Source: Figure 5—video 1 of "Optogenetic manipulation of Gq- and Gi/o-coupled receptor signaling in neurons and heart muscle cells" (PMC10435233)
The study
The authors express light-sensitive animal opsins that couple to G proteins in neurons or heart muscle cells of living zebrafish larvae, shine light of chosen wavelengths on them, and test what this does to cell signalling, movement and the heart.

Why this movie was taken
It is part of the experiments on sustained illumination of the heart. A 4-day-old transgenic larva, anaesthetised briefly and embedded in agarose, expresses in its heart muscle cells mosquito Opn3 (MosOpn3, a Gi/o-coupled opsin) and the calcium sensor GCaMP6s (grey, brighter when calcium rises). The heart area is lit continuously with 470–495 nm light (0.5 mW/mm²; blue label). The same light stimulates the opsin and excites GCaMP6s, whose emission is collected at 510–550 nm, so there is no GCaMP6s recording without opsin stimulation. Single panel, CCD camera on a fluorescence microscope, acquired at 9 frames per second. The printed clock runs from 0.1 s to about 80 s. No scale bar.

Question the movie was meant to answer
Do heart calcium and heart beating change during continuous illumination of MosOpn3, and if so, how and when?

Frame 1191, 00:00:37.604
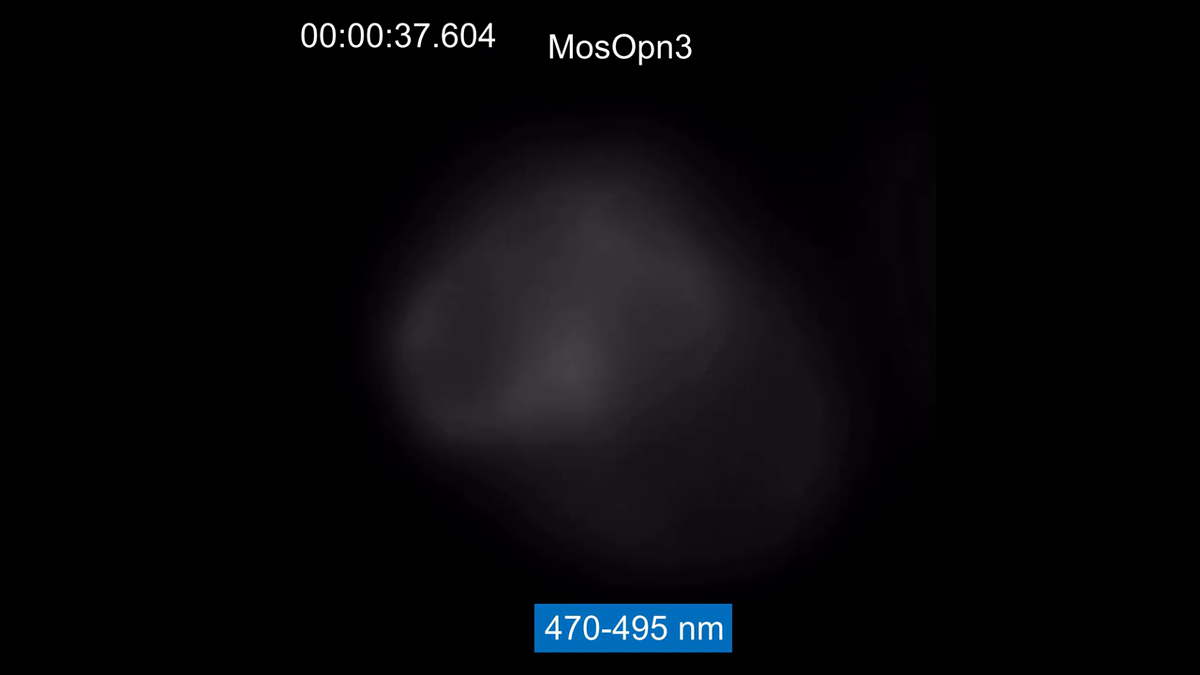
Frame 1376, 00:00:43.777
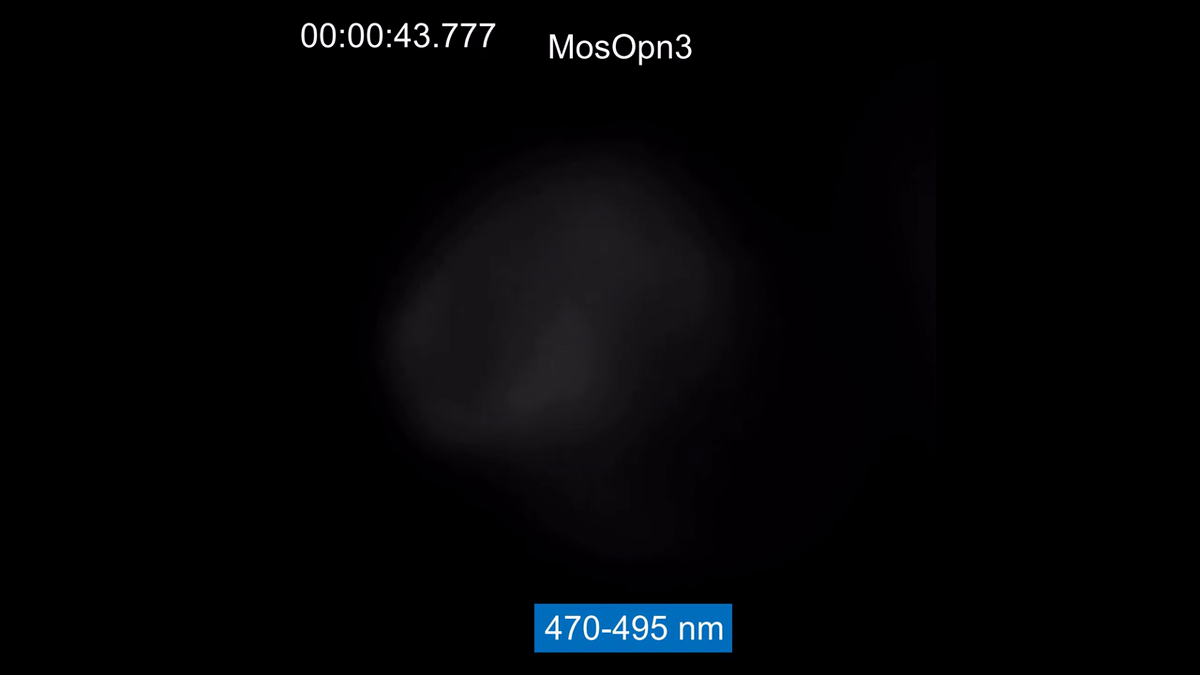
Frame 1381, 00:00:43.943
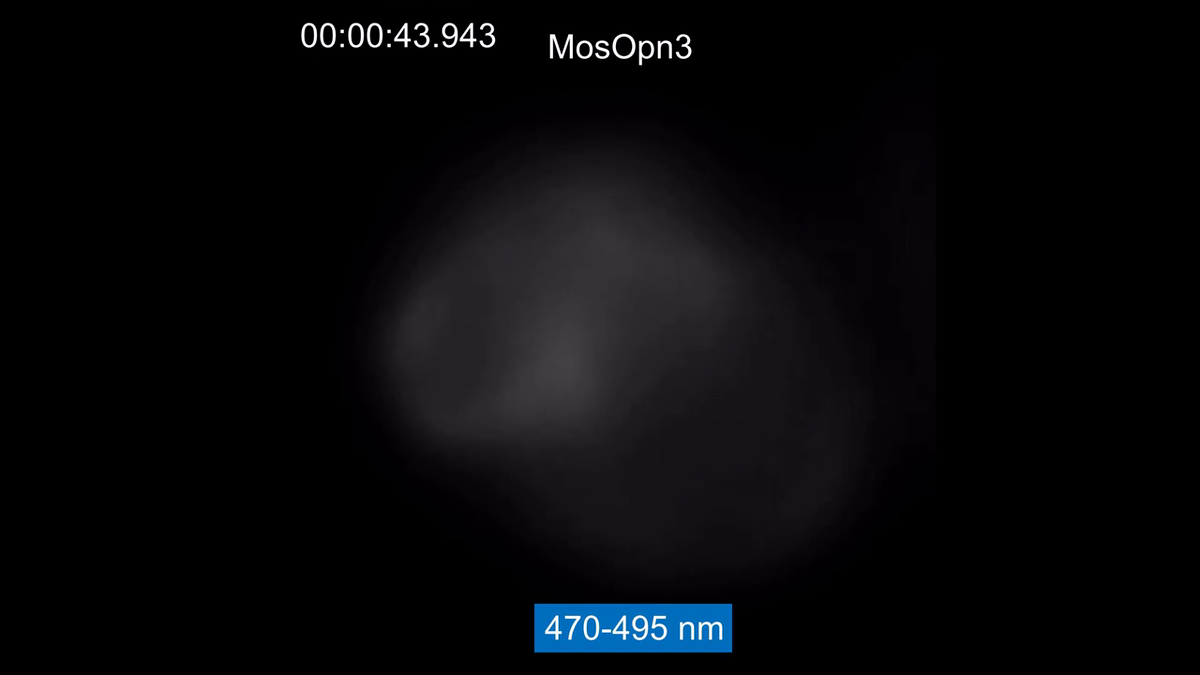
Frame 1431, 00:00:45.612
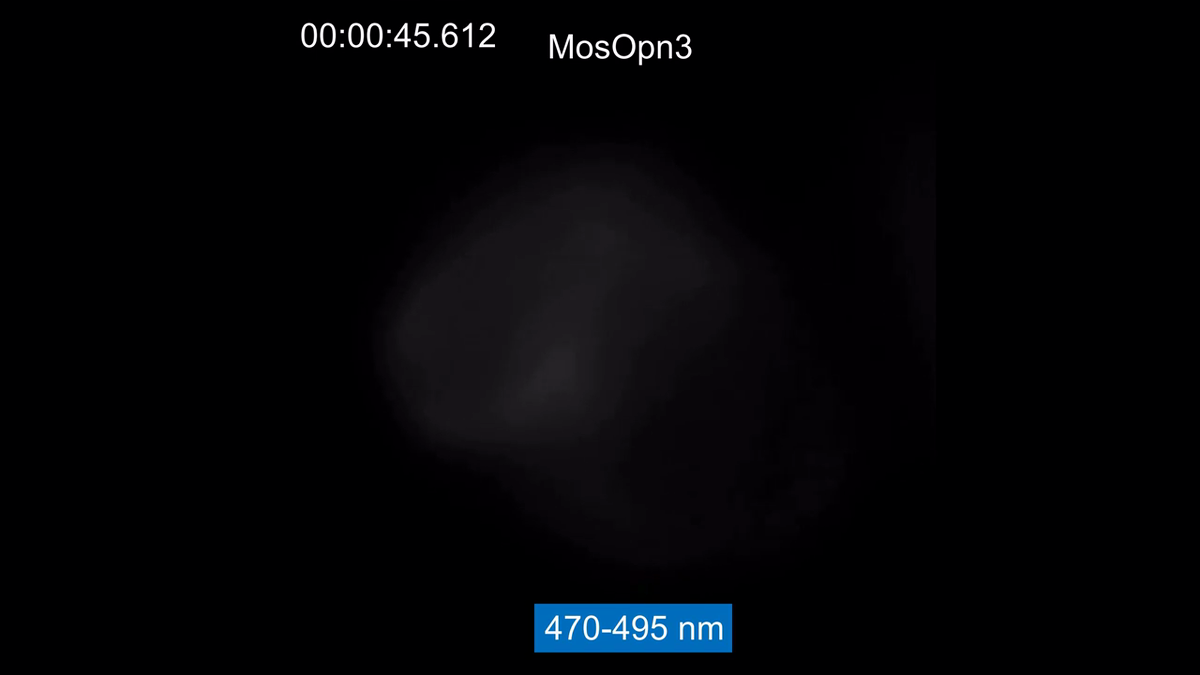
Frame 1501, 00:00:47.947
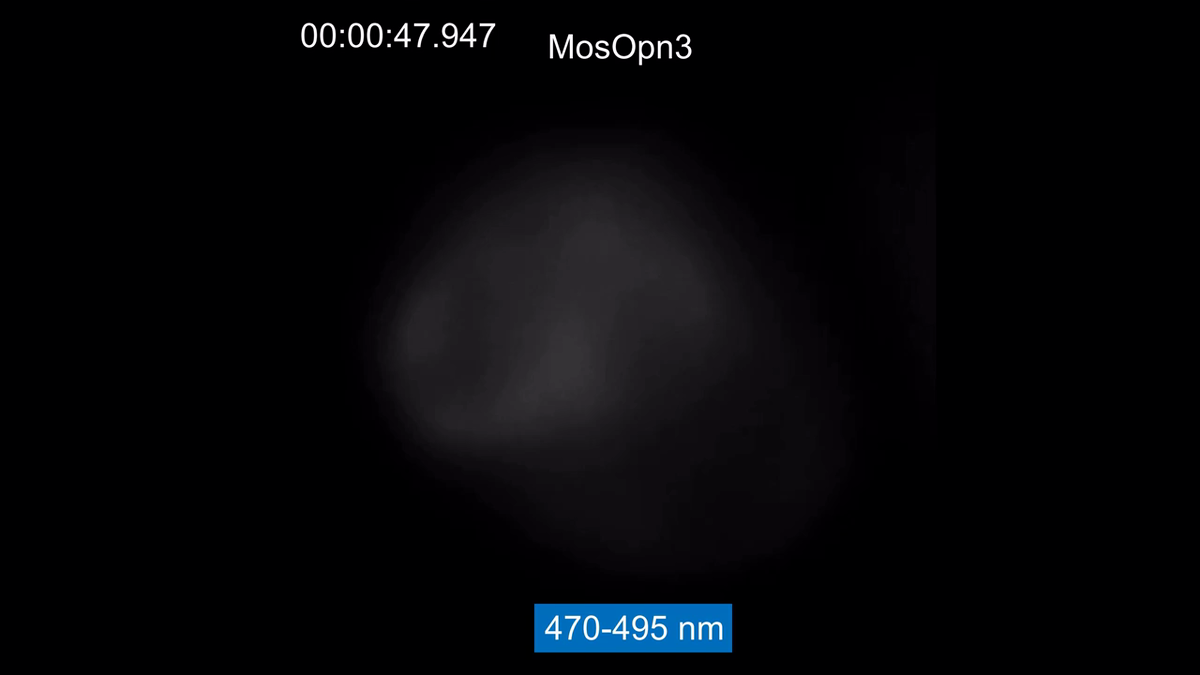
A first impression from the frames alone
Slow escape rhythm levels off near 0.4 beats per second, then jumps about fivefold within 3 s. Successive waits were 6.2, 4.2, 3.5, 3.0 and 2.7 s, then down to 2.3 s, as measured in the notes. As rates, these rise from about 0.16 to 0.43 per second in ever smaller steps. From about 70 s the waits collapse through 1.2, 0.8 and 0.7 to 0.5 s. One smoothly fading brake on one pacemaker would not obviously give a near-plateau followed by a jump. Inference: either a subsidiary pacemaker drives the slow phase and the primary one then takes over with a warm-up, or one pacemaker is bistable and positive feedback from returning calcium and cAMP flips it. Gradual loss of Gi/o signalling crossing a steep threshold is the simpler alternative.

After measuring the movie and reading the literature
Restarting fish heart plateaus, then jumps in rate
In one zebrafish larva whose heart was stopped by a light-activated brake, beating returned at one beat every two to six seconds, slowed its recovery near 0.4 beats per second, then sped up about fivefold within three seconds; the cause is not established.

A zebrafish heart carrying the Gi/o-coupled opsin MosOpn3 is held under continuous blue light. It stops near 19 s, restarts at 37.5 s and beats steadily by about 75 s. Does it recover along one smooth curve?

In this larva it does not. Waits shorten from 6.3 to 2.4 s in ever smaller steps, lengthen slightly to 2.7 s, then become 1.16, 0.83 and 0.57 s. Rate rises from 0.37 to 1.76 per second in 2.6 s. Both chambers give 29 beats. Aliasing is unlikely: decays between slow beats are smooth and final rates match the authors' 9 fps plot. A slow phase plus a switch near 71.6 s beats every single-curve fit tried. A linear slow rise does almost as well as a saturating one, so the jump is firmer than the plateau.

The cause is untested. Myocardial calcium does not rise before the jump, which counts against calcium feedback. I favour, at 45%, a steep excitability threshold within the leading region, but the one threshold law fitted did worst and no voltage or inhibitor data exist. Takeover by the sinus pacemaker keeps 25%: resolved fast beats do not reverse chamber order, but the last four slow beats show almost no lag between chambers, and site shifts within a chamber are invisible here.

On order, the upper-left chamber has started while the lower-right is flat in 3-4 of 11 slow and 3-6 of 18 fast beats; the reverse occurs in 0 of 29. By fraction of rise, lower-right is further along in 1-3 of 11 slow and 1-3 of 18 fast beats, and many are ties. If upper-left is the ventricle, as shape and decline suggest, the rhythm runs backwards. No marker proves this, and the authors show atrium first in another larva. I give it 30%.

Generality is weak. Of two larvae averaged in Fig. 5A, one shows the slow phase; the other seems to restart fast near 21 s. None of the five movies opened repeats the protocol, and three gave no usable trace. A PufTMT heart alternates pauses with fast bursts, supporting switch-like recovery only in general.

The paper plots this sequence at the edge of its shading, does not describe it, and says rhythm was not assessed. Secondary pacing by the zebrafish AV canal is known, as are Gi/GIRK slowing by light and slow firing near arrest. What is left as new is one beat-by-beat example of a slow phase and sudden switch under continuing Gi/o light.

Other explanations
1) Subsidiary pacemaker, then takeover by the normal sinus pacemaker: about 25%. For: plateau then warm-up is the expected pattern; zebrafish AV canal can pace; in the last four slow beats the UL-LR onset difference is about 0 (range -0.01 to 0.01 s) against 0.01-0.09 s in the first seven, a possible drift before the switch, though at 66.93 s UL still starts while LR is flat. Against: fast beats again show UL first where resolved (3-6 of 18) and never LR first on a flat UL.
2) Exit block lifting from a hidden fast pacemaker: about 10%. For: abruptness. Against: 1.16 and 0.83 s are not clean multiples of 0.46 s.
3) Calcium or cAMP positive feedback flipping one pacemaker: about 10%. Against, for calcium: no rise in pre-beat level or peak before the switch; myocardial signal may miss pacemaker cells. cAMP untested.
4) One smooth fading brake: about 5%. The one-component curves tried fit badly.
5) Artefact: below 5% for timing; saturation affects about the first 2 s only, and Fig. 5A plots the same sequence.

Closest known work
PMC10435233 (source, opened): plots the trace; the two regimes are not described.
Nearest outside it, PMC8558220 (opened, passages): zebrafish AV canal is a secondary pacemaker, more active when Isl1 loss weakens the sinus signal; it cites that silencing the sinoatrial region abolishes the heartbeat. Same: subsidiary automaticity. Differs: no Gi/o brake, no plateau-then-jump.
PMC8721037 (opened, passages): Gi opsin LWO slows or stops mouse stem-cell cardiac bodies via Gi/GIRK; 50% recovery 0.8 s after light off. Differs: recovery after light, not under it.
PMC13174630 (opened, passages): carbachol slows a rabbit sinoatrial cell from about 4 to 0.33 Hz or makes cells dormant; discusses phase-like transitions. Differs: not a whole heart recovering.
Left as new: the beat-by-beat slow phase then switch during continuing Gi/o light, in one larva. PMC10435232 and PMC4337365 were seen in search only.

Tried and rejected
Aliasing of a faster rhythm: rejected (6 Hz frames and the 9 fps figure agree). One smooth component: rejected among forms tried; the 'Hill' curve in a check is the same function as the logistic, not an extra test. Strict flat plateau: weakened, since constant floor fits worse (BIC 421) and a linear slow rise nearly as well as a saturating one (44.5 v 31.5). Calcium build-up as trigger: no prior rise. My first order test used unequal thresholds; replaced by the symmetric test. Pre-arrest UL phase lead (75-157 ms) not used: LR barely oscillates there. Phase folding too noisy. Frame blending cannot explain UL rising with LR flat; compression delay in the dim LR is not fully excluded. Onset maps: UL rises nearly together, so no site could be located; at 62.27, 64.60 and 69.77 s LR is further along than UL.

